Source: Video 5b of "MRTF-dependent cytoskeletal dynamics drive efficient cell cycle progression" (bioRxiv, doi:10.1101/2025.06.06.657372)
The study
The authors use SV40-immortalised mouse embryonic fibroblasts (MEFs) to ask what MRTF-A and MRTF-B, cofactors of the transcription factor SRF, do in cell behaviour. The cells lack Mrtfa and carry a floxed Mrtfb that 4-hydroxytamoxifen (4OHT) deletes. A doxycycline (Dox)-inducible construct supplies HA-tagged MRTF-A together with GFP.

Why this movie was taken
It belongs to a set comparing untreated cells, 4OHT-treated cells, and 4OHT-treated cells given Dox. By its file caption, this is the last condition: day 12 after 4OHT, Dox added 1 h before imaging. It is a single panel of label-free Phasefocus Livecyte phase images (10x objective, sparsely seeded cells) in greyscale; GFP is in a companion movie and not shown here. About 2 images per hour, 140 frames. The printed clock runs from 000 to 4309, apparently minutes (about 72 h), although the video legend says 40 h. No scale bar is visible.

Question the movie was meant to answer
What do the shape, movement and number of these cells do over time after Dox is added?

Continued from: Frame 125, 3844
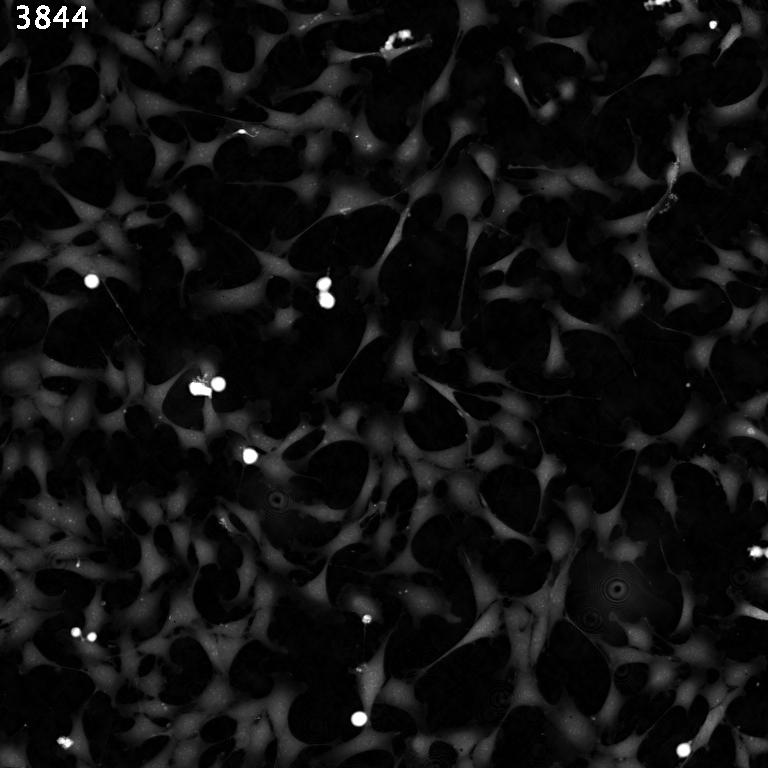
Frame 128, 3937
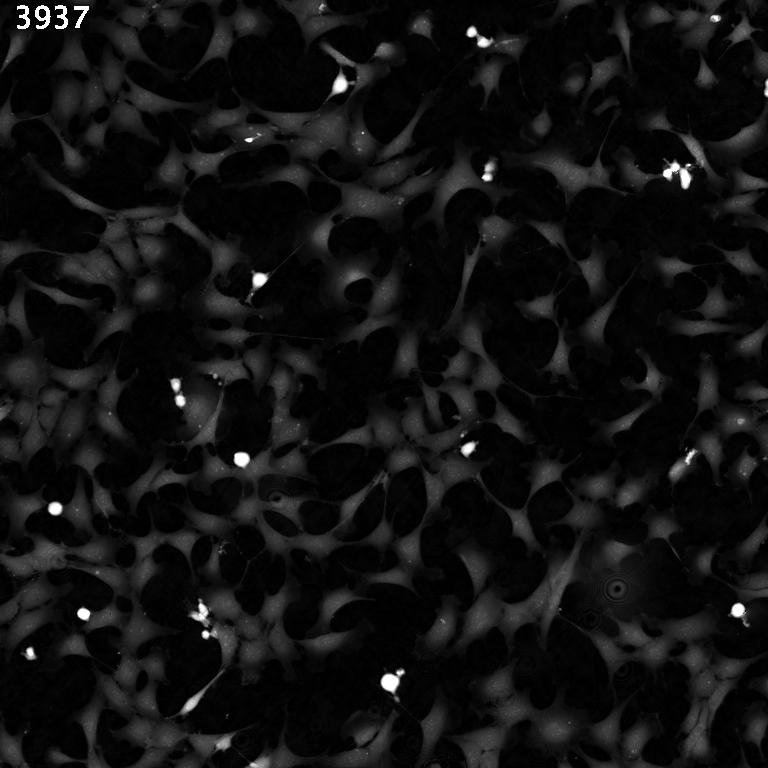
MRTF-A-restored cells keep cycling quickly, and the persistently rounded cell finally recovers its adhesion. After at least 8 h of rounding it is replaced at 3875 by a broad, cup-shaped cell that stays thin and unusually large. Daughters are hard to rule out in this crowded spot, but one big, flat cell suggests mitotic slippage, possibly leaving it polyploid; a similarly broad cell occupied the site before rounding, so it may have entered mitosis already enlarged. Death, which I kept open, now looks unlikely. The neighbouring ball is probably the pair seen beside it at 3875, while another ball appears over the flat cell at 3906 and cleaves by 3937.

Elsewhere, the central doublet's daughters separate by 3875 and flatten by 3906. At upper right and lower left, doublets appear by 3906 where no round cell was evident 30 minutes earlier, and both are lobed by 3937, showing how fast rounding and cleavage can be.

One round cell left of centre remains undivided for about 2 h. The two lower-left daughters born around 3689 shift and turn but are still round at 3906, over 3.5 h later. By 3937 a single larger ball lies there, which could be the sisters re-fusing after failed cytokinesis or a different cell.

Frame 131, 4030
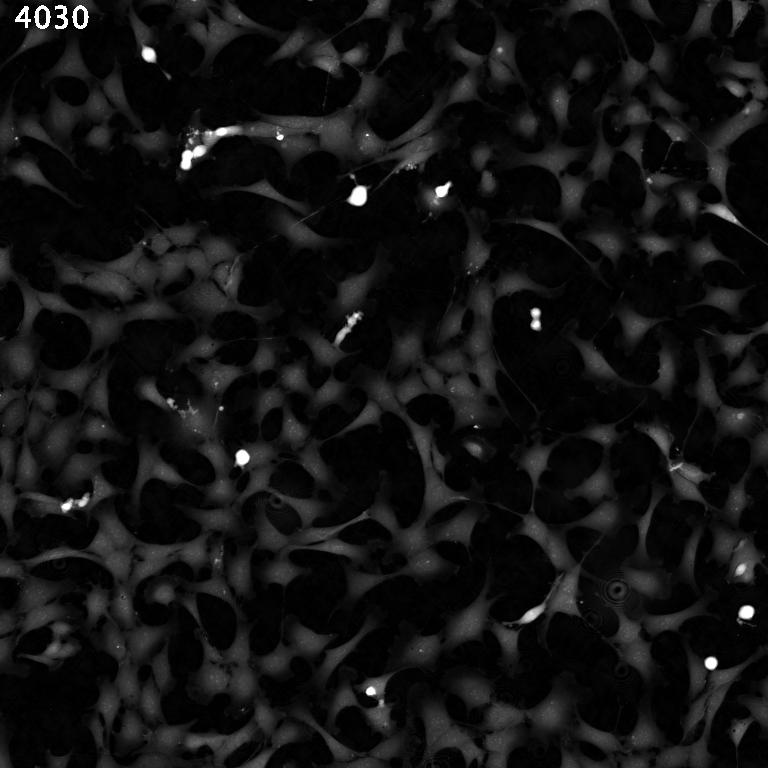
MRTF-A-restored cells keep exchanging adhesion for division: about a dozen rounded or beaded bodies remain, but most are different cells. Left of the upper centre, a ball that kept thin fibres through rounding becomes a doublet at 3968, and by 3999 cell material is spreading back along a fibre, flattening by 4030. This supports my suggestion that residual attachments aid respreading; in other work they also help orient the spindle and let daughters reoccupy their mother's footprint (PMC7614879). A faster cell nearby is round at 3968, a beaded chain at 3999 and partly flattened by 4030, probably blebbing as cortical tension relaxes. New entries balance these exits: a tailed cell at 3999 is a ball by 4030, its fibres still anchored.

The round cell left of centre has now stayed undivided for over 3 h, suggesting mitotic delay, though early death is possible. At lower left, beaded and paired bodies give way to flattened cells, and no small unspread pair remains.

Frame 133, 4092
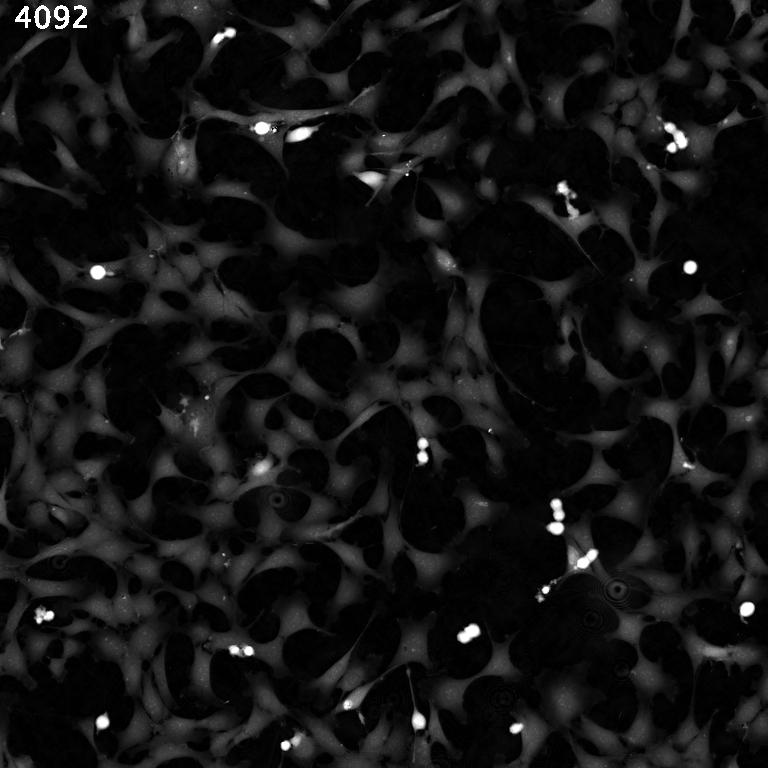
MRTF-A-restored cells enter another burst of division: rounded, doublet or lobed bodies rise from about a dozen to nearly twenty in one clock hour, much like the earlier peak, though single-view counts fluctuate. Several entries cluster right of the lower centre. A tailed spindle cell there becomes a doublet by 4061 and a beaded, probably respreading form by 4092, while its neighbour shortens around a long process and is probably the doublet at 4092. Another ball nearby cleaves between the same views.

Exit is just as quick. The tailed ball near the upper centre, still anchored at 4030, is beaded along its fibres at 4061 and flattening by 4092, further support for residual attachments guiding respreading. The doublet right of centre flattens too.

The round cell left of centre becomes lobed at 4061 and spreads by 4092, so death now looks unlikely; delayed division or slippage fits better. A three-lobed body could be multipolar mitosis, blebbing or adjacent cells. One round cell near the right edge stays undivided.

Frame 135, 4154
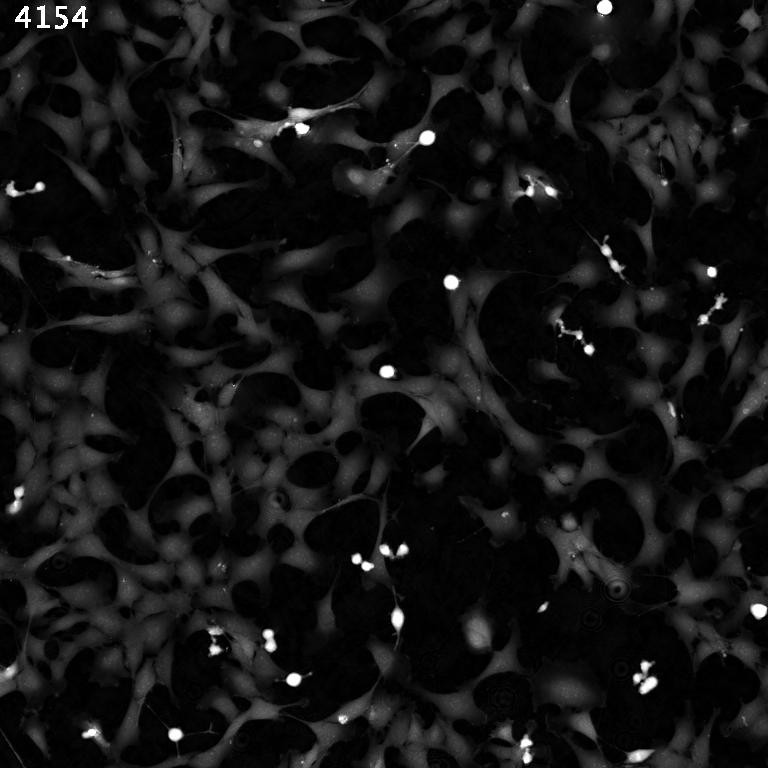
MRTF-A-restored cells sustain the mitotic burst, with just over twenty rounded, doublet or beaded bodies, so it is more than a single-view fluctuation. Two elongated cells in the lower centre are neighbouring balls at 4123 and doublets by 4154. A star-shaped cell right of centre takes the same path, probably reaching a beaded pair along a thin fibre by 4154. Adhesion loss, cleavage and the start of respreading can thus fit into about an hour.

Recovery is as fast at left, where a ball is a beaded chain at 4123 and flattened, elongated cells at 4154, as expected if cortical tension falls while adhesions reassemble. New balls at the bottom keep thin branched fibres that may guide this.

The three-lobed body resolves into what look like two pairs at 4123, and flattened cells occupy the site by 4154, so neighbouring divisions now seem likelier than multipolar mitosis. The round cell near the right edge is still undivided, suggesting delay or early death.

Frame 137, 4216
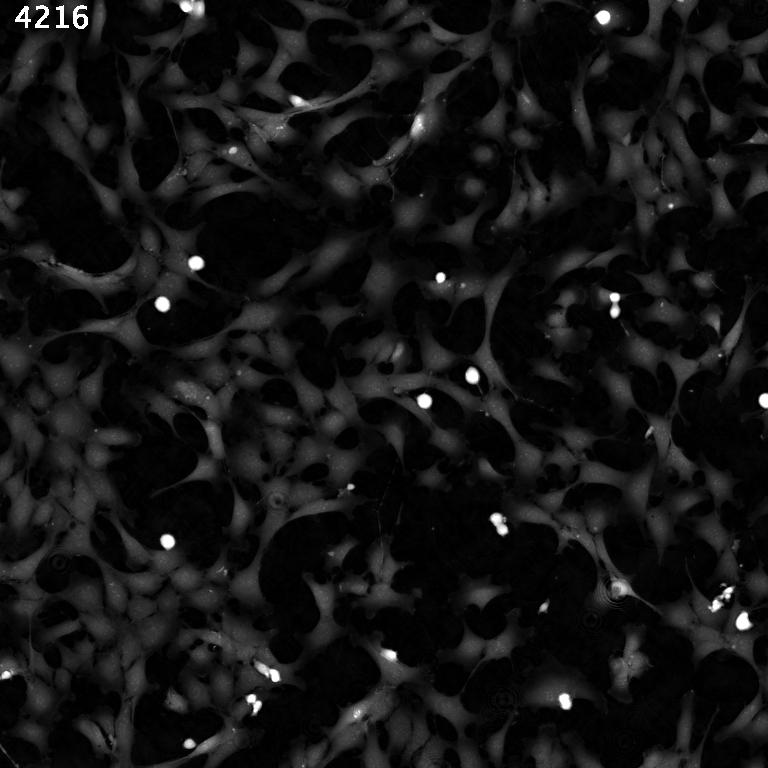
MRTF-A-restored cells keep the mitotic burst going by turnover: about twenty rounded, doublet or beaded bodies remain, but most are different cells. Right of the lower centre, a spread, star-shaped cell contracts into a narrow, tailed spindle by 4185 and is a doublet by 4216, so adhesion loss and cleavage both fit into an hour. New balls appear at left, centre and right, where no round cell was evident 30 minutes earlier.

Exits are as fast. Both lower-centre doublets beaded at 4185 have flattened by 4216, and an upper-centre ball respreads along its own fibre, again consistent with residual attachments guiding recovery. One ball near the centre leaves a small round body beside a flattened one, so its daughters probably rebuild adhesion at different rates.

The four-lobed body at lower right flattens into irregular spread cell material, which makes death unlikely, though multipolar division remains possible. The round cell near the right edge has stayed undivided since about 3937, more than 4.5 h, so its mitosis is clearly delayed compared with its neighbours, or it is dying.

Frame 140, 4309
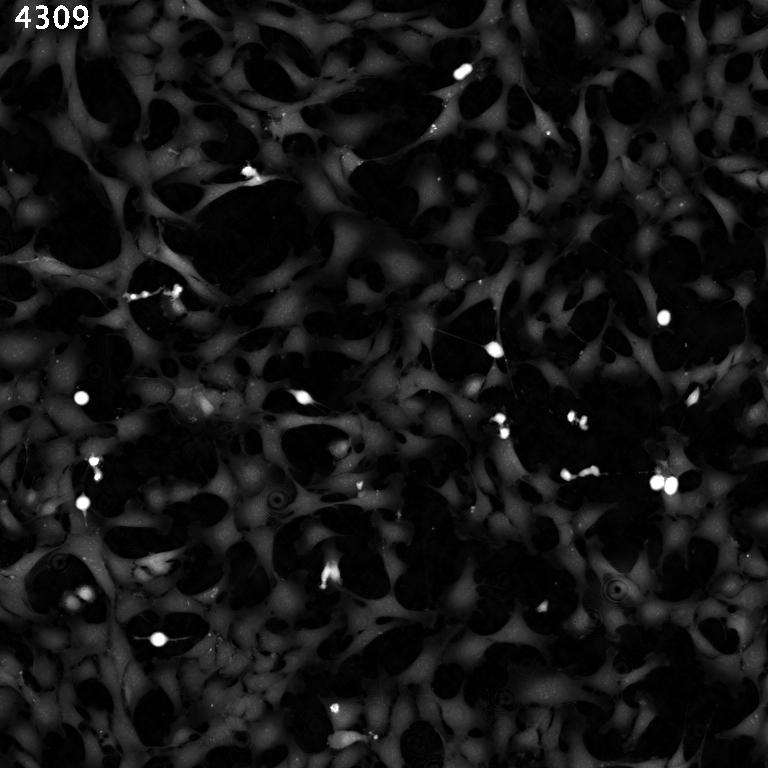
MRTF-A-restored cells end the movie still cycling fast, with nearly twenty rounded, doublet or beaded bodies, mostly different cells from those at 4216. At lower left, a ball at 4247 is lobed by 4278 and two flattening daughters by 4309. Right of centre, two thick, tailed spindle cells at 4278 are probably the doublet and beaded chain at 4309, so rounding and cleavage can fit within 30 minutes; a thin fibre still runs from the chain, probably a residual attachment. The two balls at left cleave by 4247 and flatten by 4278.

The long-rounded cell near the right edge is spreading at 4247 and flat by 4278, so a delayed mitosis or slippage fits better than early death, although an adjacent dividing pair makes its identity uncertain.

Overall, sparse, largely compact cells have become a crowded network of polarised, crawling, dividing fibroblasts, roughly 320 in the field. In companion movies at this time, cells without Dox are fewer and still mostly compact in clusters, and nearly all cells here are GFP-positive. That makes MRTF-A rescue of spreading, motility and fast proliferation much likelier than outgrowth of a few Mrtfb-retaining cells, although GFP reports the construct and not MRTF-A activity.

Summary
In other work, MRTF senses free G-actin and, with SRF, drives genes for cytoskeletal and adhesion proteins (PMC4018493), so the cytoskeleton controls its own supply. These fibroblasts begin depleted, and Dox is supplied to restore MRTF-A. At clock 000 about 25 mostly compact, isolated cells show little spreading, although several divide by 558. In the companion GFP movie just over half the cells are positive by 558 and over 90% by about 1400. One GFP-positive cell fans out from about 372. Up to 1116 the population moves and spreads no more than cells without Dox; by 1674 polarised spindles, triangles and fans dominate and crawling is widespread, probably as cells rebuild adhesions and contractility. Numbers reach roughly 35 at 1116, 45 at 1674, 65 at 2232, 160 at 3348 and 320 at 4309, with some entry from outside. Late in the movie the cells form networks that keep rearranging, while individuals withdraw, round, cleave and respread, often within 1–1.5 h. Recovery is uneven: two GFP-negative sisters born around 1581 stay compact for 20 h, while other slow but GFP-positive cells eventually migrate.

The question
After Dox, the cells change from compact and poorly motile to spread, polarised and migratory, and proliferation quickens. Typical displacement per image rises about sevenfold by 2232–2511, to about three times that of 4OHT cells without Dox and similar to the peak in untreated cells. The number doubles about every 15–20 h after 1116, against about 30 h without Dox, so MRTF loss slows division but does not block it. Frames 000, 1116, 1674, 2232, 3348 and 4309 show this. The movie answers the descriptive question clearly. It answers the causal question only with its companions: GFP appears about 10–20 h before shape and speed diverge from the no-Dox cells, and GFP-negative cells stay compact, which fits MRTF-A rescue. Recovery from plating can explain much of the change before 1116, and GFP reports the construct, not MRTF-A activity. Each is a single field. Rates also depend on the clock: 140 frames at two per hour support 72 h, not 40.

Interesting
First, the sisters born around 1581 and their mother show no detectable GFP. The mother divides, yet both daughters stay compact, barely move and do not visibly divide for 20 h, among GFP-positive neighbours that do both. This natural negative control suggests that spreading needs MRTF-A inside the cell, while division can still occur without it. The behaviour and missing GFP are clear but this is one pair; GFP lineage tracking with HA, Mrtfb and cell-cycle staining would test it.

Second, one large cell stayed round for over 8 h (3348 to 3844) and was replaced by a broad, flat cell at 3875. This suggests mitotic slippage, with SV40 large T a possible contributor. A similarly broad cell held the site before rounding, so it may already have been polyploid. Confidence is low to moderate because crowding obscures identity; live DNA and cyclin B1 markers would decide.

Third, some rounded cells keep thin fibres, and one appears to respread along them (3968–4030; another at 4030–4092). In other work such retraction fibres preserve a memory of the mother's shape (PMC7614879). Whether restored MRTF-A strengthens them is a guess; comparing fibre number and daughter placement with and without Dox, then cutting fibres by laser, would test it.

